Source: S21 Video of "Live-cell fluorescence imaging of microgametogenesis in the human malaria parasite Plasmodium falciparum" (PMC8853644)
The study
The authors develop a live widefield fluorescence method to film male gametocytes of P. falciparum (NF54 strain, grown in human red blood cells) after they are activated to form male gametes, and use it to compare untreated and drug-treated parasites.

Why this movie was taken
It is one of several examples of parasites treated with 1294, an inhibitor of the parasite kinase CDPK4 (10 µM, 3 h at 37 °C before imaging). Mature gametocytes were activated by adding them to ookinete medium at room temperature. Magenta is SiR-tubulin (microtubules), green is wheat germ agglutinin-488 (red blood cell membrane), blue is Vybrant DyeCycle Violet (DNA). Single panel; each frame is a maximum intensity projection of a z-stack (0.2 µm steps, 100x objective). Early stages were generally filmed within 0-10 min of activation, without delay between stacks; the exact times and the scale of this movie are not given, and no clock or scale bar is visible in the frames seen.

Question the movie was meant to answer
With CDPK4 inhibited, what happens over time to the parasite's shape, microtubules and DNA, and to its relation to the host red blood cell?

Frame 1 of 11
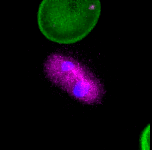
This is a male gametocyte of *P. falciparum*, the stage that turns into flagellated gametes when a mosquito takes it up. In untreated cells, activation raises cGMP and then calcium. Within about 20 minutes the cell rounds up, breaks out of its red cell, replicates its DNA three times to roughly 8N with repeated spindles, and builds axonemes in the cytoplasm. CDPK4 is a calcium-dependent kinase: in *P. berghei* its loss blocks replication, the spindle and normal axonemes [PMC8789139], while *P. falciparum* lacking it still rounds up but makes no flagella [PMC8561384]. 1294 inhibits it, though other kinases may be hit too.

The parasite is elongated with blunt ends, about twice as long as wide, which is the shape of a mature stage V gametocyte that has hardly begun to round. Most SiR-tubulin signal is diffuse, but a brighter streak runs between two separate DNA masses, a smaller one and a larger one, and overlaps part of each. The streak may be a spindle or a remaining microtubule bundle; a projection cannot settle which, and nothing here resembles coiled axonemes. Two DNA masses might mean a divided or lobed nucleus, or one nucleus plus other dye-binding material, so they do not prove replication. No WGA outline surrounds the parasite. Red cells that hold gametocytes normally label as strongly as empty ones [PMC4194377], so the host membrane has probably already gone.

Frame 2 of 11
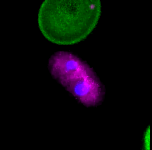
The gametocyte has barely advanced. It remains elongated with blunt ends, and a turn of the whole cell by roughly 10 degrees explains much of the apparent movement. By stage V a gametocyte has already taken apart most of its microtubule shell, and the remainder is degraded within minutes of activation [PMC8789139], which fits the mostly diffuse tubulin here. What still holds this cell long is therefore not obvious; the inner membrane plates are one guess. Without a clock, one interval cannot show that 1294 is the cause.

The two DNA masses stay separate, compact and unequal, and neither has grown in outline. Their DNA content cannot be read, because the signal is at its display ceiling wherever dye and tubulin overlap. The brighter SiR-tubulin streak persists, so it is a lasting structure rather than noise. It runs along the same flank of both masses, overlapping the larger one's edge. That position fits a leftover cytoplasmic bundle at least as well as a spindle, but the projection hides depth. No axoneme-like filaments have appeared, and there is still no WGA rim around the parasite.

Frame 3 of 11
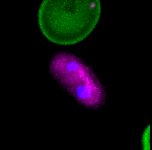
The gametocyte holds its state for another interval, still about twice as long as wide and blunt-ended, so it has not begun to round. The slight shift of the whole cell, and a marginally wider gap between the DNA masses, are too small to count as growth or chromosome separation.

The SiR-tubulin streak now looks more continuous, passing beside the smaller DNA mass and along one side of the larger one. *Plasmodium* divides with its nuclear envelope intact, so a mitotic spindle should lie inside the nucleus, closely tied to DNA. A band running alongside both masses therefore leans towards a cytoplasmic bundle, probably remnant microtubules, though the dye does not mark the envelope and the projection merges depths.

Neither DNA mass has enlarged in outline or split; a rise in DNA content would not show where the signal is saturated. No axoneme-like filaments have formed. Missing axonemes would fit a block by 1294, but loss of CDPK4 alone leaves rounding intact in *P. falciparum* [PMC8561384], so the unrounded shape needs another reason, such as slow progress, failed activation or an effect on other kinases.

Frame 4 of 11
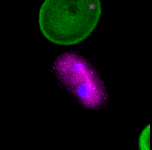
The gametocyte remains elongated and blunt-ended, with no decisive progress toward rounding. Its two DNA masses lie slightly closer together than before, so the small widening noted earlier was not sustained separation. The whole cell has also turned a little, and rolling or tilting could shift the masses' apparent spacing in the projection.

The SiR-tubulin streak now appears narrower and more continuous, crossing the edge of the smaller DNA mass and reaching the side of the larger one. This could be microtubules gathering into a tighter bundle, or the same bundle seen from a new angle or in better focus; its contrast against the rest of the cell has hardly changed. The smaller mass shows about a third less visible area, which the tubulin lying over it explains by masking the DNA signal, so this is not DNA loss. Overlap in a projection does not show attachment, so spindle and cytoplasmic bundle both stay open.

Neither DNA mass has divided, no coiled axonemes are visible, and the parasite still lacks a WGA rim. The missing axonemes remain compatible with CDPK4 inhibition; the lack of rounding is not what CDPK4 loss alone would predict.

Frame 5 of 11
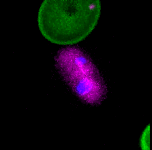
The gametocyte has drifted and turned until one blunt end nearly touches the neighbouring red cell, but it has not advanced in development. The red cell barely moved, so the parasite is probably loose in the medium. It remains elongated, with no WGA rim of its own.

What changed is how the tubulin bundle lies against the DNA. SiR-tubulin now meets the opposite side of the smaller mass and runs as a thin line toward the larger one, where it broadens over the same side as before. Rolling of the cell could do this if bundle and smaller mass sit at different depths; bending or sliding of the bundle is also possible, as is movement between colour channels. A mass that swaps sides of the bundle in one interval is unlikely to be fixed to its end, so the apparent link between the two masses is weaker evidence for a spindle than it looks.

The masses lie slightly farther apart, within the earlier back-and-forth, so this is not segregation. Axonemes are not evident, and the saturated signal could not show a modest DNA gain.

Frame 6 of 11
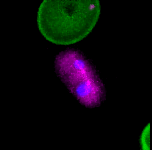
The gametocyte has still not entered a new stage. It keeps its elongated, blunt-ended form, and a small gap has reopened between it and the neighbouring red cell, so their near-contact was a chance approach of a loose cell rather than adhesion.

The microtubule link between the DNA masses persists but looks different again. The thin SiR-tubulin line is now a broader, patchy band, brightest just beside the smaller mass and at the near corner of the larger one, with less intense overlap on the larger mass itself. Growth of the bundle could broaden it, but its appearance has swung back and forth before, so rolling of the cell or blur during the z-stack is the safer reading. The two bright ends are not enough to call spindle poles.

The DNA masses keep essentially the same spacing and sizes, arguing against a segregating spindle. Without axonemes or a visible DNA increase, a stall under 1294 remains plausible, though unproven without a clock or untreated cell here.

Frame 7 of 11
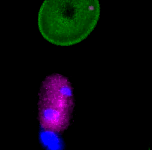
The gametocyte has been carried away from the red cell, by more than half that cell's width, and turned by about 40 degrees, but it has not developed further. The neighbouring red cell hardly moved while the one at the far corner almost left the field, so local flow of medium is a likelier cause than parasite motility, and no flagella are visible. The parasite is still an elongated ovoid with no WGA rim. Its length-to-width ratio drops from about 2.0 to 1.8 in this one step, together with the displacement, so tilting is likelier than rounding.

A large, bright DNA body now touches the blunt end nearest the larger mass. Both internal masses remain, and the body lacks obvious SiR-tubulin or WGA signal, so it is probably a drifting dead cell or released DNA, not replicated or expelled parasite DNA.

The smaller mass now lies at the cell edge, and SiR-tubulin is brightest between the masses and over the larger one, with only a weak link to the smaller. Rolling, or movement between channels, could cause this. It weakens the earlier case for a spindle joining both masses. No axonemes are evident.

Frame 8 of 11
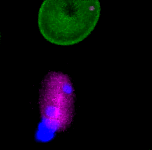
The gametocyte still shows no developmental advance: it remains an elongated ovoid of about the same length, with no WGA rim. The bright DNA body has shifted and now overlaps one blunt end, revealing a lobed outline that lies mostly outside the parasite. Both internal DNA masses persist at similar spacing, so this body is still best read as outside material drifting against the cell, perhaps stuck to it. In a projection, overlap does not mean entry, and this is not DNA gain by the parasite.

The microtubule bundle has kept its length and contrast but lies nearer the cell's midline, brightest along one side of the larger mass. It still runs up to the level of the smaller mass, yet now passes well to one side of it. A roll about the long axis explains this: the two overlapped earlier only in projection, so a spindle spanning both masses is now unlikely. A bundle associated with the larger mass alone, or a cytoplasmic remnant, remains possible. The larger mass looks more compact because tubulin masks part of it. No axonemes or DNA segregation are evident.

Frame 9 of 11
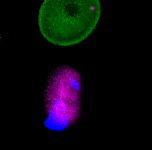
The gametocyte and the outside DNA body have moved together toward the red cell, which stayed put, so the body is now more likely stuck to the parasite than drifting past it. It has also swung further over the blunt end and changed outline, which suggests that it pivots or is soft. It remains far brighter than the two internal masses, and both of these are still in place. The larger one looks dim only where tubulin masks its DNA signal, so nothing shows that the parasite has lost DNA, and the body is still best read as foreign material.

The brightest SiR-tubulin now overlaps the larger DNA mass instead of lying beside it, while a fainter band runs on through mid-cell, clear of the smaller mass. Rolling of the cell would explain this, as well as the smaller mass's narrower oval shape. A bundle associated with the larger mass is favoured over a spindle joining both, though projection cannot place it inside the nucleus. Axonemes and DNA segregation remain absent, still compatible with a 1294 block; the absence of rounding need not come from CDPK4.

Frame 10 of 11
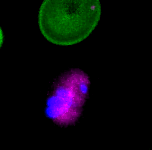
The gametocyte itself has not advanced, but the outside DNA body has shifted from its blunt end onto its flank. The body stayed with the parasite while the cell turned, which supports sticking. Its new position needs more than a turn in the plane: it slid or pivoted over the surface, or the cell tipped. Its lobed edge still protrudes beyond the parasite, and the merged DNA area is no greater than the body and larger mass covered when apart, so the sudden broad DNA area comes from overlap, not replication or uptake.

The larger internal mass can no longer be picked out. If it has kept its place relative to the smaller one, it lies beneath the middle of the merged signal; the lobe nearest mid-cell sits too close to the smaller mass to match it well. Its DNA content can no longer be judged. The smaller mass remains separate near the opposite edge, looking more compact, as tilting could make it.

SiR-tubulin forms one bright patch in mid-cell and another farther along, within or beside the merged DNA, again clear of the smaller mass. That keeps a spindle joining both masses unlikely. The parasite remains an elongated ovoid without axonemes or a WGA rim; the missing axonemes still fit a 1294 block.

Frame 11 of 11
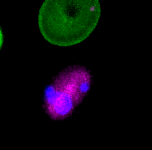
The gametocyte ends the sequence without reaching a later stage, although the DNA signal over it has been rearranged. Most of that signal now forms one large, round mass within the parasite's outline, with an oval lobe at the flank that barely protrudes. The outside body probably moved farther across the surface as the cell turned. Entry cannot be excluded in a projection, but a body that arrived from outside is not evidence of replication.

The round mass is about twice as wide as the parasite's larger internal mass was, so it is mainly the outside body, and the larger mass probably still lies hidden under the merged signal. The total DNA area has not grown. The smaller mass keeps its place but looks rounder, as tilting would make it.

SiR-tubulin is brightest in mid-cell and over the round mass, still without a convincing link to the smaller one. The cell stays ovoid, without axonemes, visible segregation or a WGA rim. Host membrane loss without axonemes is consistent with a CDPK4 block, but the failure to round is not: *P. falciparum* lacking CDPK4 still becomes spherical on activation [PMC8561384]. Poor activation, ill health or other targets of 1294 remain open.

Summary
A male gametocyte of *P. falciparum* is built to change quickly. In untreated cells, activation raises calcium, and within about 20 minutes the parasite rounds up, leaves its red cell, replicates its DNA to roughly 8N and assembles axonemes. CDPK4 is one of the kinases that carry the calcium signal into replication and later steps. The movie has no clock, so times here are frame numbers.

From frame 1 the parasite was an elongated, blunt-ended cell, about twice as long as wide, without a WGA rim, holding two unequal DNA masses and a SiR-tubulin streak. Through frame 6 it turned and drifted, and the masses moved slightly apart and together without segregating. In frame 7 it was displaced, probably by flow, and a large DNA body from outside touched it. That body then travelled with the cell, shifting from its end to its flank, and by frame 11 it probably overlapped it. The length-to-width ratio fell in one step at frame 7, from about 2.0 to 1.8, and then stayed near 1.7, so tilting is likelier than steady rounding. The tubulin bundle kept its length, but as the cell rolled it came to lie well to one side of the smaller mass. No axonemes appeared.

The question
This movie answers the question partly. Under 1294 the parasite did not become spherical (frames 1–11), kept a diffuse tubulin signal with one persistent bundle, and formed no visible axonemes. An untreated cell from the same study (S4) is round, with a sharp bar-like spindle that gives way to several axoneme filaments inside a WGA rim. Here the DNA masses neither segregated nor grew in outline in frames 1–9, but DNA content cannot be judged at any point, because the signal is saturated where tubulin overlaps, and in frames 10–11 the attached body hides the larger mass. No WGA rim was visible from frame 1, so host membrane loss probably came before filming and egress itself was not seen. Another 1294-treated cell (S20) does keep its rim.

The absence of axonemes fits a CDPK4 block. The absence of rounding does not follow from it: *P. falciparum* lacking CDPK4 still becomes spherical but makes no flagella [PMC8561384], and another treated cell here (S18) ends much rounder. Failed or slow activation, poor health and other targets of 1294 therefore remain open.

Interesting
First, the parasite lacks a WGA rim yet stays elongated, whereas rounding normally comes before the host membrane is shed [PMC4194377]. Weak labelling is unlikely, since gametocyte-bearing red cells label like empty ones in that assay. Either membrane loss can be separated from rounding, or the red cell was damaged before activation. My confidence is moderate that the membrane is gone and low as to why. Filming from before activation with a second red cell marker, such as glycophorin antibody, and a parasitophorous vacuole marker would test this.

Second, two unequal DNA masses persist in frames 1–9, and the tubulin bundle joins the smaller one only in some projections. A mitotic spindle would also be unexpected if CDPK4 were fully blocked, since *P. berghei* cells lacking it form none two minutes after activation [PMC8789139]. A leftover bundle is likelier, though the nuclear and cortical microtubules of *P. falciparum* are normally gone by stage V [PMC9419145]. The smaller mass lies near the cell edge in frames 7–11 and could be a nuclear lobe, detached chromatin or DNA stuck to the surface. I am confident there are two signals, but not what they are. Nuclear envelope, centromere and kinetochore markers with expansion microscopy would identify them.

Third, the outside DNA body stays with the parasite in frames 7–11 as both move. The exposed parasite surface may be sticky, or the released DNA may be. Adhesion is likely, its cause unknown. DNase treatment, gentle flow and comparison with untreated gametocytes would help, and unprojected z-stacks would show whether the body stays outside.

